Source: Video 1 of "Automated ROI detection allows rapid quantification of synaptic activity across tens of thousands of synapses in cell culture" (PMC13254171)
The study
The authors build an automated analysis pipeline (Suite2p plus Python scripts) for calcium imaging in cultured rat neurons, and use it to test compounds and patient antibodies that act on synapses or NMDA receptors.

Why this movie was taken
It appears to be the basic example of the raw recordings, with no test compound. Wild-type rat corticohippocampal neurons, about 19-22 days in culture, express the calcium indicator GCaMP6f from the synapsin promoter (grey, brighter when calcium rises). The bath has no magnesium, which unblocks NMDA receptors, and contains TTX, which blocks action potentials. Single panel, widefield, 40x water objective; chosen regions contained 1-4 neuronal somata with their neurites. Recorded at 20 frames per second; the printed clock runs from 0.0 to 10.0 s. The scale bar has no label; from the stated 0.325 µm per pixel it is about 25 µm.

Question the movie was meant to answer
Under these conditions, does GCaMP6f fluorescence change over time, and if so where, how far does it extend and how long does it last?

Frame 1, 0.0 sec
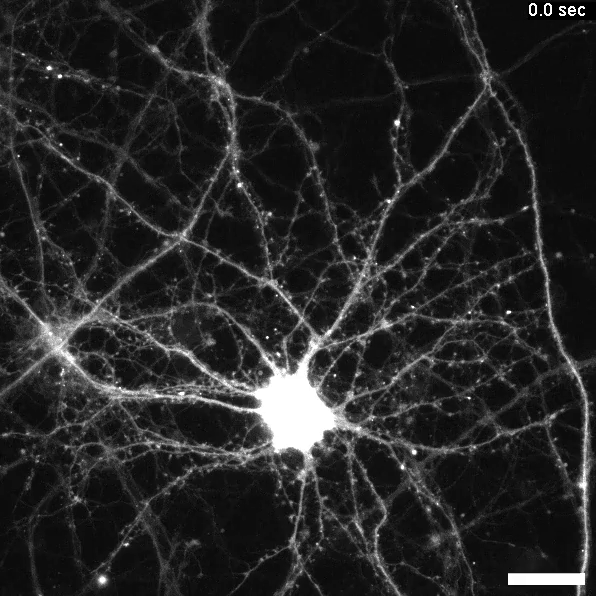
The neuron at the centre is mature and at rest or close to it, wired into a network whose spikes are silenced by TTX. Its soma sends out many branching dendrites studded with small protrusions, probably spines, where excitatory synapses sit. Neurites of other cells cross them, and a dimmer convergence of processes to the left may mark a second neuron.

Even without action potentials, presynaptic terminals occasionally release single vesicles of glutamate. At resting potential magnesium normally plugs most NMDA receptors; in this magnesium-free bath, glutamate bound with a co-agonist can open them and let calcium into the spine. GCaMP6f should report this as a brief brightening. The movie therefore probes whether such miniature synaptic events appear, whether they stay within a spine or spread into the dendrite, and how quickly calcium is cleared by pumps, exchangers and buffers.

For now, the fairly even signal along the dendrites gives the baseline. A single frame cannot tell an active synapse from a steadily bright one: the bright puncta could be calcium-loaded spines, dense indicator or debris. The soma is saturated on this display, probably because it is thick and rich in indicator, so its brightness is not evidence of high calcium.

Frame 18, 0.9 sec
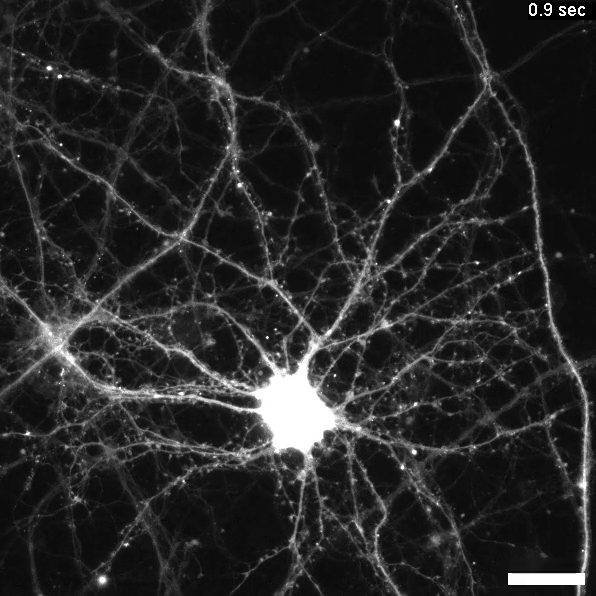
Individual synapses are now reporting calcium entry one by one, while the neuron as a whole stays quiet. A spot on a thin neurite below the second convergence of processes brightens by 0.2 s, fades over the next few tenths and is nearly gone by 0.6 s. By 0.9 s other sites have lit up, including one on the large dendrite running up and away from the soma and one on a neurite at the far left, while several puncta that were bright at the start have dimmed.

Each signal stays within about a micron or two, with no obvious brightening of the adjoining shaft. The scattered timing fits independent spontaneous vesicle release, with NMDA receptors probably admitting the calcium. Diffusion, buffering and extrusion, plus GCaMP6f's own kinetics, would shape the decay.

The first frame was therefore not a pure baseline, since some of its puncta were already active. Other bright puncta have not changed, so they are more likely dense indicator or debris.

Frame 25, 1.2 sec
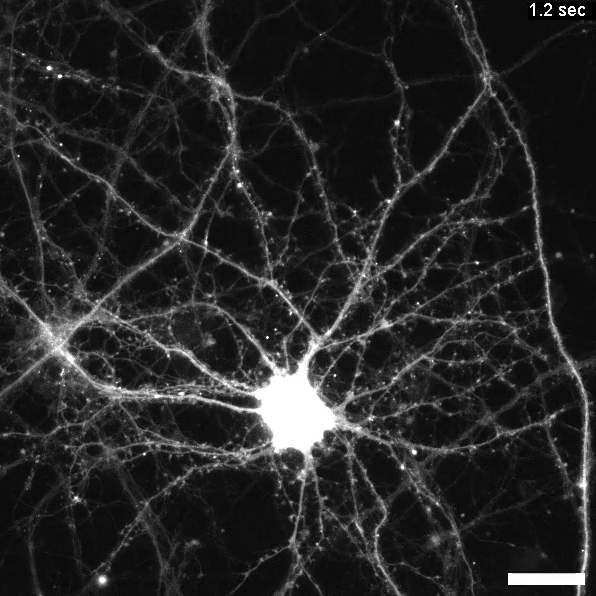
Synapses keep firing independently, and calcium is not always held at a single point. A site on a fine neurite beside the large ascending dendrite lights up at about 1.1 s, after being dim a tenth of a second earlier, and is still visible at 1.2 s. Near the branch point of the dendrite to its left, a thin crossing process brightens at about 1.2 s as a bright spot with a streak several micrometres long. Meanwhile the far-left site active at 0.9 s has faded, and the one on the thin upper neurite has dimmed.

The rise within a frame or two, followed by decay over a few tenths of a second, fits brief receptor opening followed by slower clearance and indicator unbinding. The streak qualifies the earlier note's limit of a micron or two: calcium probably spreads into thin shafts, where little volume dilutes it, or voltage-gated channels or internal stores add to it. The larger dendrites show no travelling wave, so activity remains local.

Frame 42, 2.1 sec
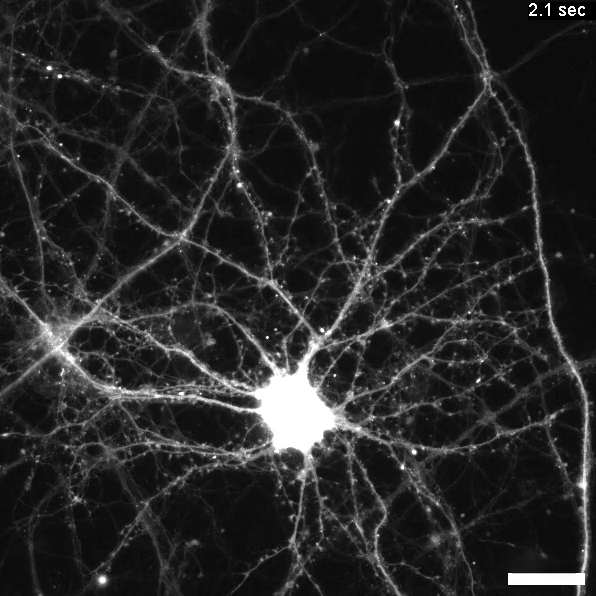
Calcium entry keeps moving from synapse to synapse while the dendritic trunks stay steady, and at least one site appears to fire again. The site beside the large ascending dendrite and the streak near the branch point, both lit at 1.2 s, have faded. Another site, on a dendrite above the soma, lights up at about 1.3 s, stays bright for about 0.2 s and falls by half by 1.6 s. One on a distal branch follows at about 1.6 s. A site to the right of the soma appears by 1.8 s and is still bright at 2.1 s, when a new one lights up at the base of the ascending dendrite.

The thin upper neurite's site, dim at 1.6 s, brightens again by 1.9 s. That suggests repeated release onto one synapse, though neighbouring synapses could be blurred together here. Durations differ, perhaps because NMDA receptor opening and spine clearance vary. The site near the soma does not visibly recruit its parent dendrite, so calcium probably stays mostly in the spine.

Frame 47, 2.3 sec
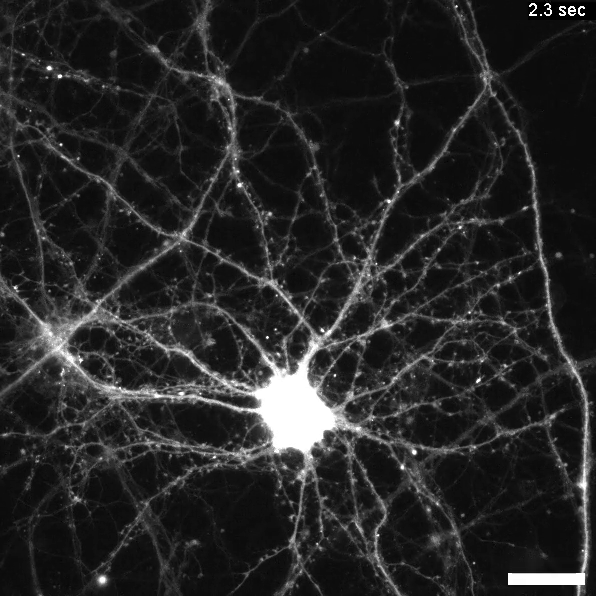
Calcium keeps entering at scattered, independent synapses while their dendrites stay quiet. Beside the second convergence of processes, a small irregular site goes from dim to bright within about 50 ms just after 2.1 s, then weakens but is still visible at 2.3 s. A spot on the dendrite bundle left of the soma and another on a branch to the upper right light up at about 2.2 s, and one on the far-left dendrite follows at 2.3 s.

Over the same interval, the far-left neurite's site, the thin upper neurite's second event and the one at the base of the ascending dendrite fade. The abrupt rise and slower fall fit rapid glutamate-gated entry, probably through NMDA receptors, followed by clearance and indicator unbinding.

These synapses lie far apart and light up in no spatial order, which argues against a spreading signal. The site right of the soma stays bright, so it may have prolonged or repeated entry.

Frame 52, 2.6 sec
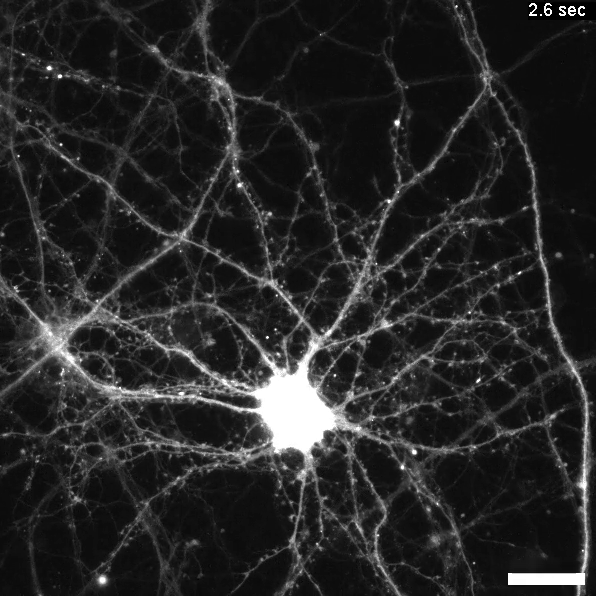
One synapse on the thin upper neurite takes up calcium again while most of those active at 2.3 s are clearing theirs. Its spot, modest at 2.3 s, brightens at about 2.4 s and is still strong at 2.6 s. This is probably the site with two earlier clear events, which would make at least a third in under three seconds. A high release probability at its terminal could explain that, as could several synapses crowded together; a single neurite of unknown origin cannot tell us which. The shaft around it does not visibly brighten.

Meanwhile the small site beside the second convergence of processes falls below half its peak by about 2.5 s, and the upper-right branch site returns close to its surroundings within about half a second of lighting up. The site in the bundle left of the soma rose only slightly and is back near its resting level by about 2.5 s, so its load was probably small. The large dendrites stay steady, so these spines probably clear calcium locally without exciting the parent cell.

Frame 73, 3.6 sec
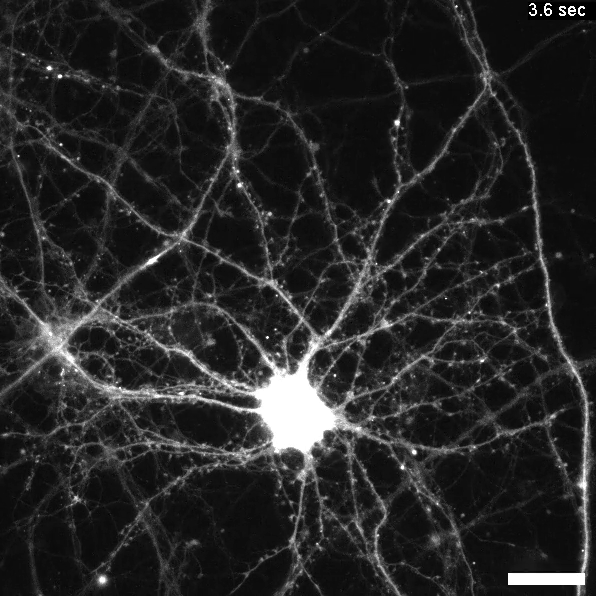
Calcium now rises in stretches of dendritic shaft as well as in small spots. A segment just above the junction on the ascending process that joins the left-hand convergence brightens by 2.9 s. At 3.1 s it is weaker, and a thin streak appears further down the same pathway. That streak fades, and by 3.6 s a much stronger one, roughly 5 µm long, has appeared beyond the next branch point, toward the probable second neuron.

The order looks like movement along a dendrite, but no continuous front links the sites, and the stretch between the last two shows nothing clear at 3.4 s. Separate synaptic inputs, or patchy release from internal stores triggered by NMDA-receptor calcium, are both possible; crossing neurites may also contribute. The earlier statement that large dendrites stay steady therefore no longer holds everywhere.

Elsewhere entry stays local: the bright site among the dendrites right of the soma has faded by 3.6 s, while the central neuron's trunks show no shared rise.

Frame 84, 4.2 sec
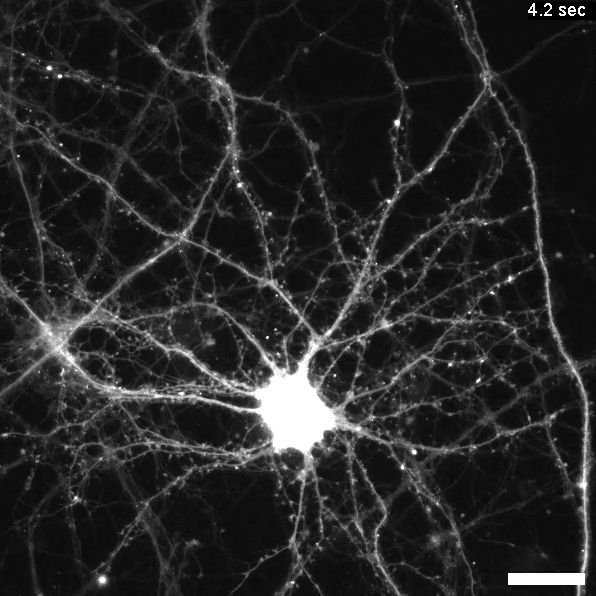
The dendrite feeding the left-hand convergence clears its calcium signal where it arose, while individual synapses elsewhere take their turn. The strong shaft streak seen at 3.6 s stays bright to about 3.8 s, falls to a little over half its peak by 4.0 s and to about a third by 4.2 s. Its width stays close to 5 µm as it declines, so calcium does not visibly travel along the shaft, and neither the branch point behind it nor the convergence ahead brightens in turn. This weakens the idea of a regenerative wave and favours a local load that pumps, exchangers and buffers remove in place, more slowly than in most of the small sites, which lose half their signal in about 0.2 s. Its source, synaptic entry or store release, remains unresolved.

A synapse about 4 µm beside the repeatedly active site on the thin upper neurite lights up at about 3.7 s and fades by 3.9–4.0 s, and the active site itself brightens again at about 4.0 s, so active sites are indeed crowded there. A spot on the large ascending dendrite follows at about 4.0 s. The short streak among the fine dendrites right of the soma, where the earlier long-lasting site lay, climbs from about 3.6 s to a peak at 4.0 s and is still bright at 4.2 s. The central neuron's trunks still show no shared rise.

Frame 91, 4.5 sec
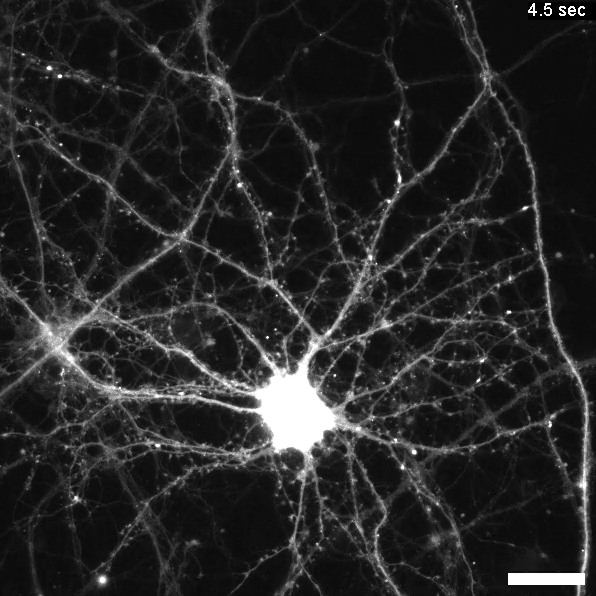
Synapses across the central neuron's arbor keep admitting calcium independently, and even neighbouring events do not merge into a shared dendritic signal. A site near the tip of a branch reaching toward the long neurite at the right brightens just after 4.2 s and is still bright at 4.5 s. The lower end of the thin upper neurite, where it meets the large ascending dendrite, follows at about 4.4 s as a streak several micrometres long. Within about 0.05 s a spot lights up some 26 µm nearer the soma on that dendrite. Calcium could not diffuse that far in one frame and the shaft between them stays steady, so separate releases are likeliest, although a brief depolarisation could in principle link them.

The streak probably reflects calcium spreading within a thin process, with the larger trunk diluting whatever reaches it. By 4.5 s new spots also appear on branches right of the soma, and one active there at 4.2 s has largely cleared. The short streak dips by 4.3 s and partly recovers at about 4.4 s, so it probably receives a further input rather than just clearing slowly.

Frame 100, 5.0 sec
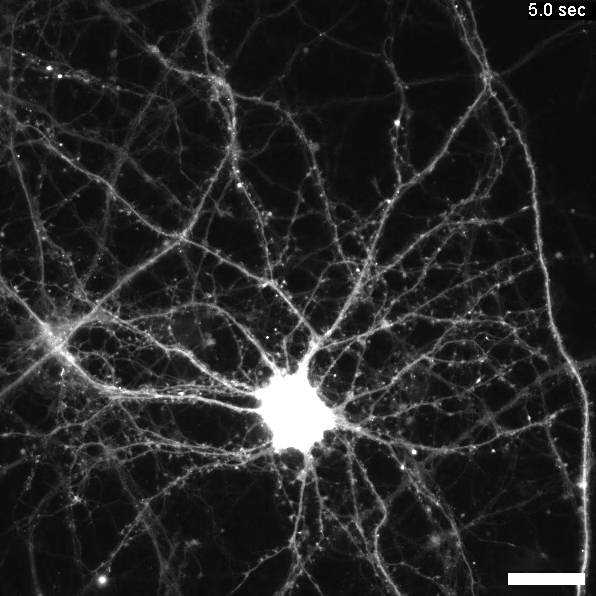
Synapses on the central neuron mostly clear the calcium admitted around 4.5 s, and new sites take over within the same arbor. The branch-tip site by the long right-hand neurite, the streak at the foot of the thin upper neurite and the spot nearer the soma on the ascending dendrite all subside by 5.0 s. The short streak right of the soma is still bright because it loads again: it jumps at about 4.6 s to its brightest so far, then declines by 5.0 s. That compartment therefore probably receives repeated release.

A site beside the dendrite to the left of the ascending one lights up at about 4.6 s and decays over the next few tenths. A tiny curved process among the right-hand branches follows at 4.9 s. By 5.0 s a spot appears about 6 µm from the one that has just faded on the ascending dendrite. The trunk shows no matching rise between these last two, so separate vesicle releases fit better than calcium travelling between them, though chance proximity cannot exclude local coupling.

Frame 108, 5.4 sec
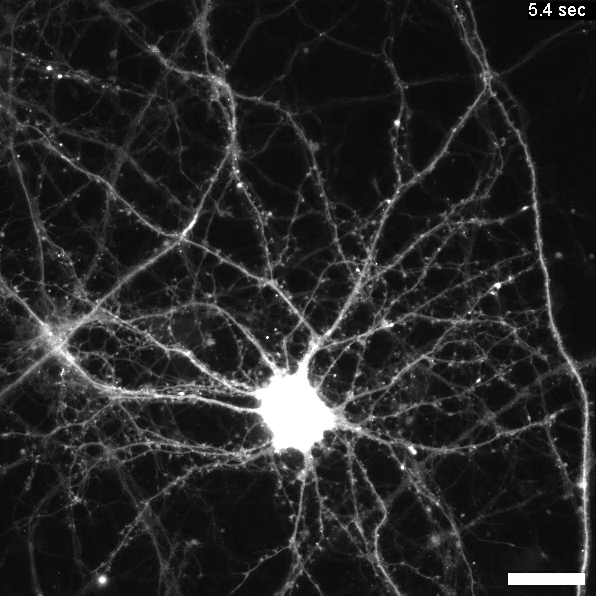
The dendrite leading toward the left-hand convergence takes up calcium again, so its earlier activity was not a single occurrence. A short stretch of its upper part, about 5 µm from the one that loaded at 2.9 s, brightens at about 5.0–5.1 s. A stronger streak appears some 35–40 µm further along, just above the next branch point, by 5.2 s and begins to weaken by 5.4 s. With no rise between them, and a delay of only about 0.2 s, probably too short for diffusion or a typical store-driven calcium wave, separate inputs remain likely. The repeated order could also mean electrical coupling within the branch.

In the central neuron's arbor, the branch-tip site beside the long right-hand neurite reactivates by about 5.1 s. A streak on a right-hand dendrite follows at about 5.3 s, then an irregular site farther out is strongly lit by 5.4 s, still without a shared trunk rise. The curved process clears its signal. The short streak right of the soma brightens afresh at about 5.0 and 5.2 s; with a dark start to the recording, this fits repeated entry and not steady indicator fluorescence.

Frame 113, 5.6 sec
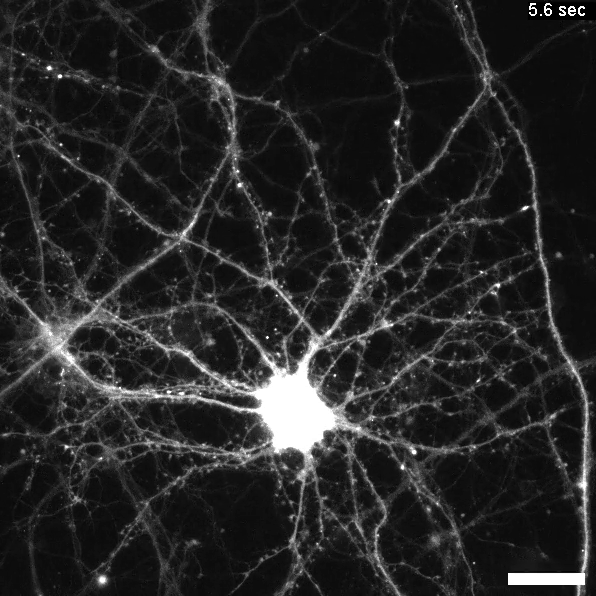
The left-hand dendrite is clearing its latest calcium load, while the central neuron's synapses keep admitting calcium site by site. The streak above the branch point keeps more than half of its peak signal at 5.6 s, about 0.35 s after the peak, so this shaft clears more slowly than most small sites. It again sends no clear rise through the junction, which supports a local load rather than a regenerative wave.

In the right-hand arbor, the irregular site shrinks and dims. A spot about 7 µm from it lights up at about 5.5 s and is already weaker by 5.6 s. Nothing visible links them, so chance release among crowded synapses is likeliest. The branch-tip site by the long neurite, active since about 5.1 s, brightens further, probably from renewed entry before its earlier load was cleared.

Distant spots also appear at about 5.5 s, one at lower left and one high on the dendrite left of the ascending one. The lingering short streak right of the soma now dims, as expected once repeated entry pauses there.

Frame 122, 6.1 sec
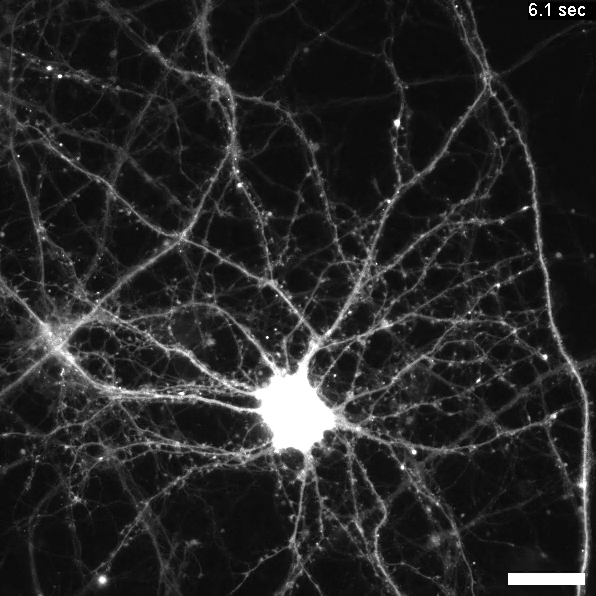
Calcium entry continues to pass between separate synapses, about half of them in the central neuron's dense right-hand arbor. The irregular site fades, and a spot roughly 8 µm farther out, apparently on the same thin branch, lights up at about 5.7 s and weakens by 6.0 s. The irregular site then flashes again at about 6.0 s. On a neighbouring dendrite a site brightens at about 5.8 s, followed at about 6.0 s by another some 13 µm farther from the soma. The outward order could suggest spread, but no rise in the shaft joins them and one site refires, so independent releases onto crowded synapses remain likelier.

The frequently active site on the thin upper neurite brightens strongly again at about 5.9 s and stays bright. A second short stretch, about 9 µm nearer the ascending dendrite, is also bright until about 6.0 s, while the neurite between the two does not change. This fits high-release terminals at separate points, or several synapses blurred together.

The branch-tip site beside the long neurite stays bright until about 6.0 s, then dims, a slow decline consistent with repeated entry on top of incomplete clearance. The trunks still show no shared rise.

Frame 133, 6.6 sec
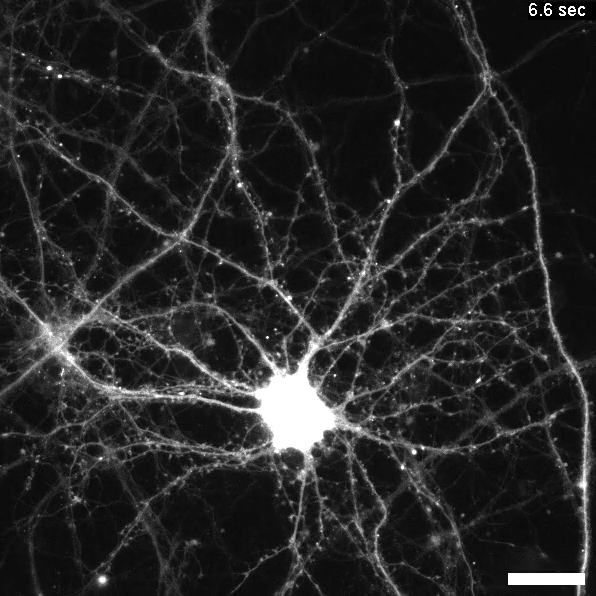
Most synapses active at 6.1 s are clearing their calcium, and a larger share of release now falls at sites nearer the central soma. The outer right-hand sites dim. The site on the thin upper neurite stays bright until about 6.4 s and only then declines, so its entry was sustained or repeated for about half a second. The short streak right of the soma, probably the long-lasting one, brightens again at about 6.2 s and once more by 6.6 s, which favours repeated entry there over slow clearance alone.

A site on the dendrite left of the ascending one lights up strongly within a frame at about 6.2 s and fades over the next few tenths. On the large ascending dendrite, a spot lights up at about 6.3 s and has largely faded by 6.6 s; another, about 7 µm nearer the soma, is bright at 6.6 s. The trunk between them shows no matching rise, so separate inputs remain likelier than somaward spread. A second spot on the dendrite to its left brightens at about 6.5 s, as does a small streak in the right-hand arbor, which begins to weaken within about 0.1 s. The different lifetimes probably reflect different calcium loads, repeats and clearance in each compartment, with no neuron-wide response.

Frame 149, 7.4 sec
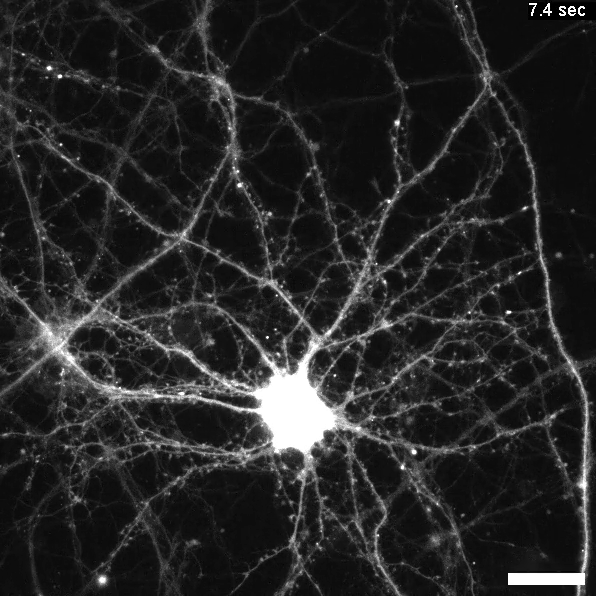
Synapses in the central neuron's right-hand arbor now take about half or slightly more of the calcium entry, while those near the soma active at 6.6 s clear theirs. The spots on the ascending dendrite and on the dendrite to its left fade, as does the small right-hand streak. A separate spot roughly 13 µm from that streak appears at 6.8 s and is weaker by 6.9 s, and another between it and the soma follows at about 6.9 s.

Farther up the arbor, a site on a thin branch, apparently where the irregular site flashed before, lights up abruptly at 6.8 s and has shrunk by 7.0 s. A spot about 3 µm nearer the soma follows at about 7.1 s. That one could be local spread or a crowded neighbour, but a brighter site some 10 µm off, apparently on an adjacent dendrite, then lights up abruptly at about 7.3 s and lasts to 7.4 s, together with a site farther out on the first branch. No signal bridges these processes, so independent releases remain likelier.

The branch-tip site by the long neurite brightens again by 7.4 s, strengthening the case for repeated release there. The trunks show no shared rise.

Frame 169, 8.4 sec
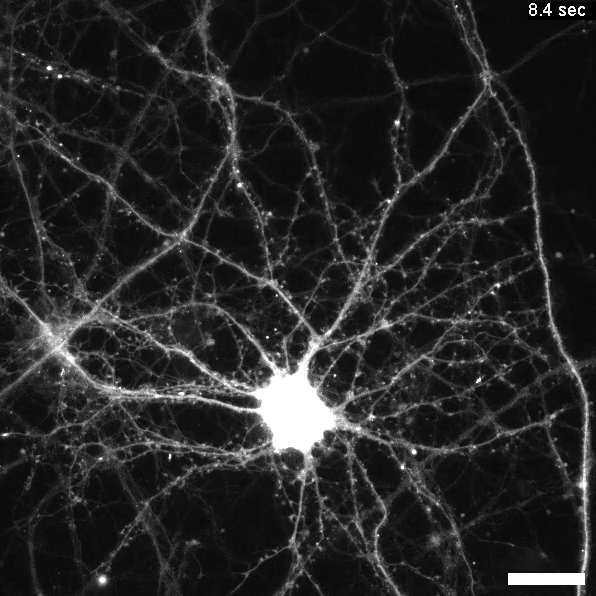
Synapses in the central neuron's right-hand arbor keep admitting calcium, now with clearly different time courses. The bright site from 7.4 s shrinks and is gone by 7.9 s, and the branch-tip site by the long neurite dims. A spot closer to the ascending dendrite, lit by 7.6 s, clears by 8.2 s; another, on the lower right dendrite, appears at 7.8 s and is nearly gone by 8.2 s.

The streak on a thin process between them, the same short streak right of the soma that has flashed many times, behaves differently. It brightens at 7.6 s, falls again by about 7.9 s, then climbs in steps over about 0.4 s to a new peak at 8.4 s. Each step rises within a frame or two, so this looks like several releases adding up before the last load is cleared, not one slow entry. By contrast, a curved streak on a fine process left of the ascending dendrite appears within one frame at about 8.0 s, is half gone by 8.2 s and faint by 8.3 s, as expected for a single opening of its receptors followed by ordinary clearance.

By 8.4 s new sites light up farther out on the right, below left of the soma and at far left. The trunks still show no shared rise.

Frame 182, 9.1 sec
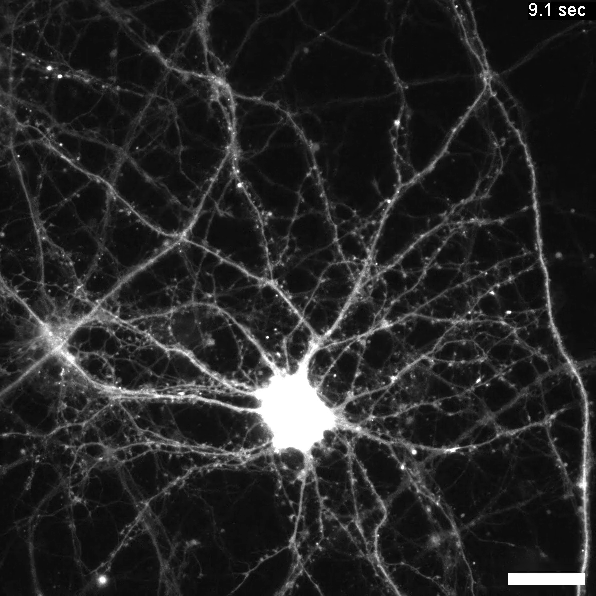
Synapses in the central neuron's right-hand arbor still take slightly more than half of the calcium entry, and some sites reload before they clear. The streak on the thin process that peaked at 8.4 s falls by about half by 8.7 s, then rises again to the same height at about 8.9 s and is declining at 9.1 s. Its persistence therefore comes from renewed entry, or from store release triggered by it, and not from slow clearance. A spot on a nearby fine process that lights up at about 8.7 s without a repeat is largely cleared by 9.0 s.

Farther out, the site lit at 8.4 s gives way at about 8.5 s to one some 3 µm nearer the soma, which dips and brightens again before 9.1 s. Over so short a distance, diffusion along the branch is as plausible as a neighbouring synapse for the first step, but the later recovery needs fresh calcium.

The far-left site and the one below left of the soma have faded. New entry appears at about 9.0 s near the outer branches. By 9.1 s a site nearer the soma has strengthened, and a streak roughly 4 µm long lies along the lower right dendrite, so its shaft probably shares the load locally; the rest of that dendrite stays steady.

